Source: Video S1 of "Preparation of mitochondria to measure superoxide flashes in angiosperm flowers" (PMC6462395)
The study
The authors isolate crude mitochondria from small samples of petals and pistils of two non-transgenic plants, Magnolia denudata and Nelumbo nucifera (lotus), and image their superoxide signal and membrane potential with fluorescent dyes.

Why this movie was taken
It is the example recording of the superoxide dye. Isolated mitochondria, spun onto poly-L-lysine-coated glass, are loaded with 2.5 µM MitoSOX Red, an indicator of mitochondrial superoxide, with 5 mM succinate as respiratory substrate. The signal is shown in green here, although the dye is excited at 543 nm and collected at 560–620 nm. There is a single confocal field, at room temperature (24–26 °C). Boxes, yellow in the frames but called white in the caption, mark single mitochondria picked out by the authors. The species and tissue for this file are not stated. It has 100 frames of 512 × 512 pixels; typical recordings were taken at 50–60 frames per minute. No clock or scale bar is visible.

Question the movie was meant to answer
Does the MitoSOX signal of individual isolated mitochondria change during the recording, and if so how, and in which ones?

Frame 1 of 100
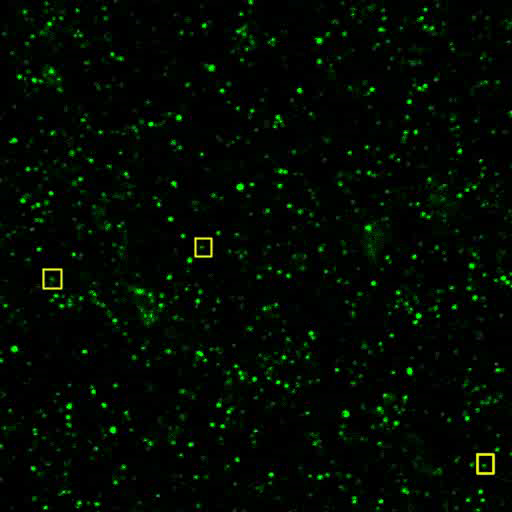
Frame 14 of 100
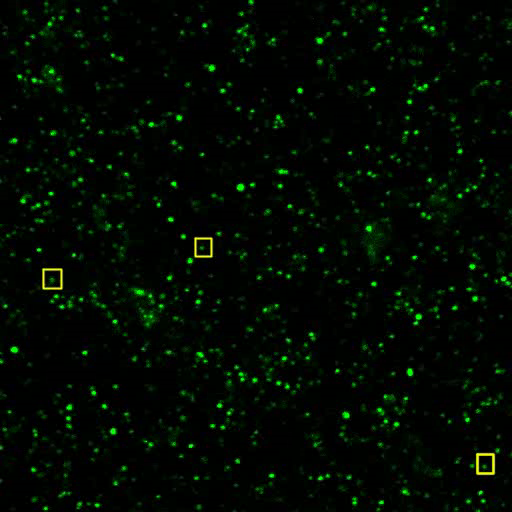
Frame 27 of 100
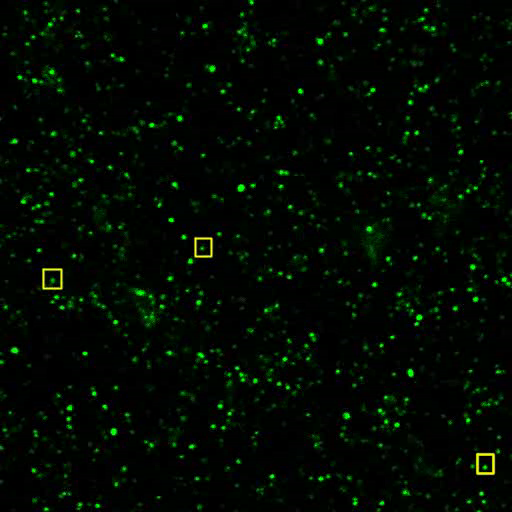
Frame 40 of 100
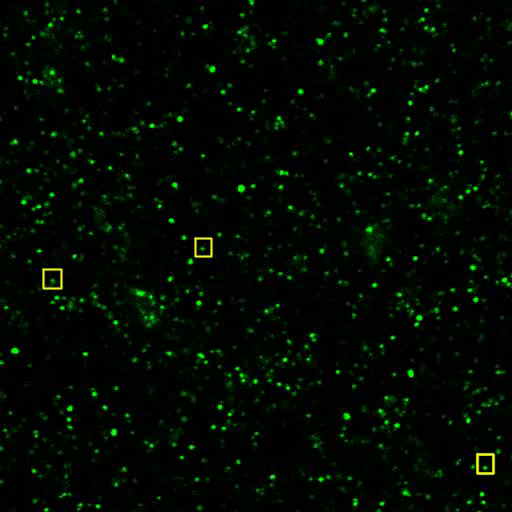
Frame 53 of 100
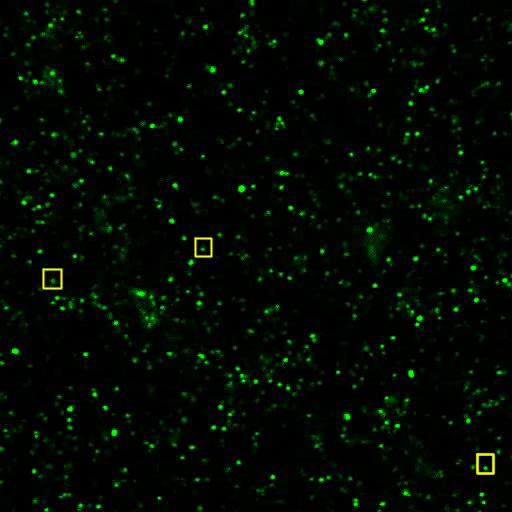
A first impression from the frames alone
Single mitochondria gain MitoSOX signal in discrete, staggered steps while their neighbours stay flat. Seen: after a flat start, each boxed organelle brightens by roughly half. The leftmost rises from about frame 14, the lower-right from about frame 20 and the central by frame 25. Similarly bright unboxed mitochondria do not gain as much by frames 25–36. Established: MitoSOX oxidation is cumulative and potential-driven uptake also affects the signal. Inference: short independent bursts of superoxide fit best, because a shared focus or laser effect should move many organelles together. Limits: the authors chose these organelles, the central step falls on a refresh of the stored video, and a single organelle tilting in depth would look similar.

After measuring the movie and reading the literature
Single flower mitochondria brighten in sudden steps
In isolated flower mitochondria carrying a superoxide dye, 55 of 334 measured organelles, including the three boxed by the authors, brighten abruptly at separate times while the field as a whole stays steady; the source paper already plots such jumps as superoxide flashes, and this movie cannot show whether superoxide causes them.

The cause cannot be tested here: there is no inert dye, scavenger, z-stack, uncoupled movie or simultaneous potential signal. What can be tested is whether single organelles brighten in steps, and they do.

In this one MitoSOX movie the three boxed organelles gain 38%, 37% and 50% between frames 1-12 and 25-36, while unboxed organelles of similar brightness have a median ratio of 0.96-0.98. Only 3 of 116, 1 of 115 and 0 of 118 of those match the boxed gains. Boxed organelles are nevertheless not unique: a blind detector finds 55 of 334 stepping up at some time and 2 of 334 stepping down. The same detector recovers artificial steps equally in both directions (782 and 788 of 872), so the asymmetry is in the data. At a lower threshold it weakens to 106 versus 27, and the paper's bare 0.2-in-10-frames rule gives 166 rises and 118 mirrored falls, much of it probably noise in this compressed file.

The video refreshes every 12 frames. The central step coincides with a refresh, so its abruptness is not evidence, and the other two lose part of their gain at the next-but-one refresh. All three gains survive in the refresh frames alone.

Independent bouts of dye oxidation are the best single cause, at about 55%. One-way, lasting steps fit an irreversible dye, and the paper reports fewer events with ADP or FCCP, though about a third remain with FCCP. Several measurements count against a simple reading. Stepping organelles narrow and shift slightly; this follows the ordinary width-brightness slope but does not exclude settling into focus. Nearby events coincide in 5 of 21 pairs against 1.8 expected. The gain also fades, to a median of 66% after 35-39 frames in 31 events, whereas injected permanent steps keep 100%. Dye redistribution is therefore a serious rival: MitoSOX products brighten on DNA, and potential swings are large in the TMRM movie.

The paper already has the finding. Its text defines and classifies these events, the Video S1 caption names the boxed organelles, Fig. 3A appears to be a crop of this movie around the leftmost one, and Fig. 3C-F plots the steps. By its scale bar, Fig. 3C shows a rise of nearly 3 df/F0, against 0.42 measured here for the leftmost organelle; this is unresolved. The observation is real and already published; the fading is a small, untested remainder. Interest is low.

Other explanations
1. Tilting, settling or moving into focus (about 20%). For: stepping organelles narrow (median log width -0.019 versus -0.001; 78% of 55 narrow) and shift more (0.18 versus 0.10 px); both differ from 218 flat controls at p<1e-7. Against: random focus motion should also give downward steps (2 versus 55), and the narrowing follows the ordinary width-brightness slope (-0.085 versus -0.087). That slope could itself contain focus motion, so this does not exclude one-way settling. No z data.

2. Dye redistribution, unquenching or potential-driven uptake (about 20%). For: DNA binding raises MitoSOX fluorescence 20- to 25-fold (PMC6278870); potential swings are frequent in the TMRM movie; the fading after the step. Against: nothing decisive; untested without two dyes.

3. Compression artefact (about 5% for the set; high for the timing of the central step). Against: leftmost and lower-right rise between refreshes; 29% of the 55 events lie within a frame of a refresh, 25% expected.

4. Shared laser or whole-field focus change: rejected by the flat median and neighbours.

Near-neighbour coincidence: 5 of 21 pairs versus 1.8 expected, at the edge of the shuffled range 0-5. Complete independence is therefore not proved.

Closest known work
Nearest: PMC6462395 (source, opened): same movie, same boxed organelles, same interpretation, plotted in Fig. 3. Left over here: the population count on this movie, the up/down asymmetry test and the fading measurement.
PMC2946926 (opened at passages): muscle fibres, MitoSOX rises with RPmt flashes, non-reversible dye; intact cells and paired sensor.
PMC8278022 (opened at passages): isolated mitochondria with unsynchronised TMRE depolarisations; MitoSOX in H9c2 cells, no single-organelle MitoSOX steps in the passages read.
PMC6278870 (opened at passages): DNA binding brightens MitoSOX products.
PMC3981180, PMC5331265 (abstracts in search only): flashes as matrix alkalinisation; bear on cpYFP.

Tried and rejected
- Whole-field laser or focus change: rejected.
- Detector bias as the source of the asymmetry: rejected by injected up and down steps.
- Fading as a selection effect alone: I first suspected this; injected steps do not fade.
- Refresh clustering: not found, 29% versus 25%.
- Narrowing as proof of focus motion: not diagnostic.
- Spatial coordination: inconclusive, 5 of 21 pairs.
- TMRM movie as an inert-dye control: unsuitable.
- Digitising Fig. 3C against the movie: figure not available to scripts; compared by eye only.

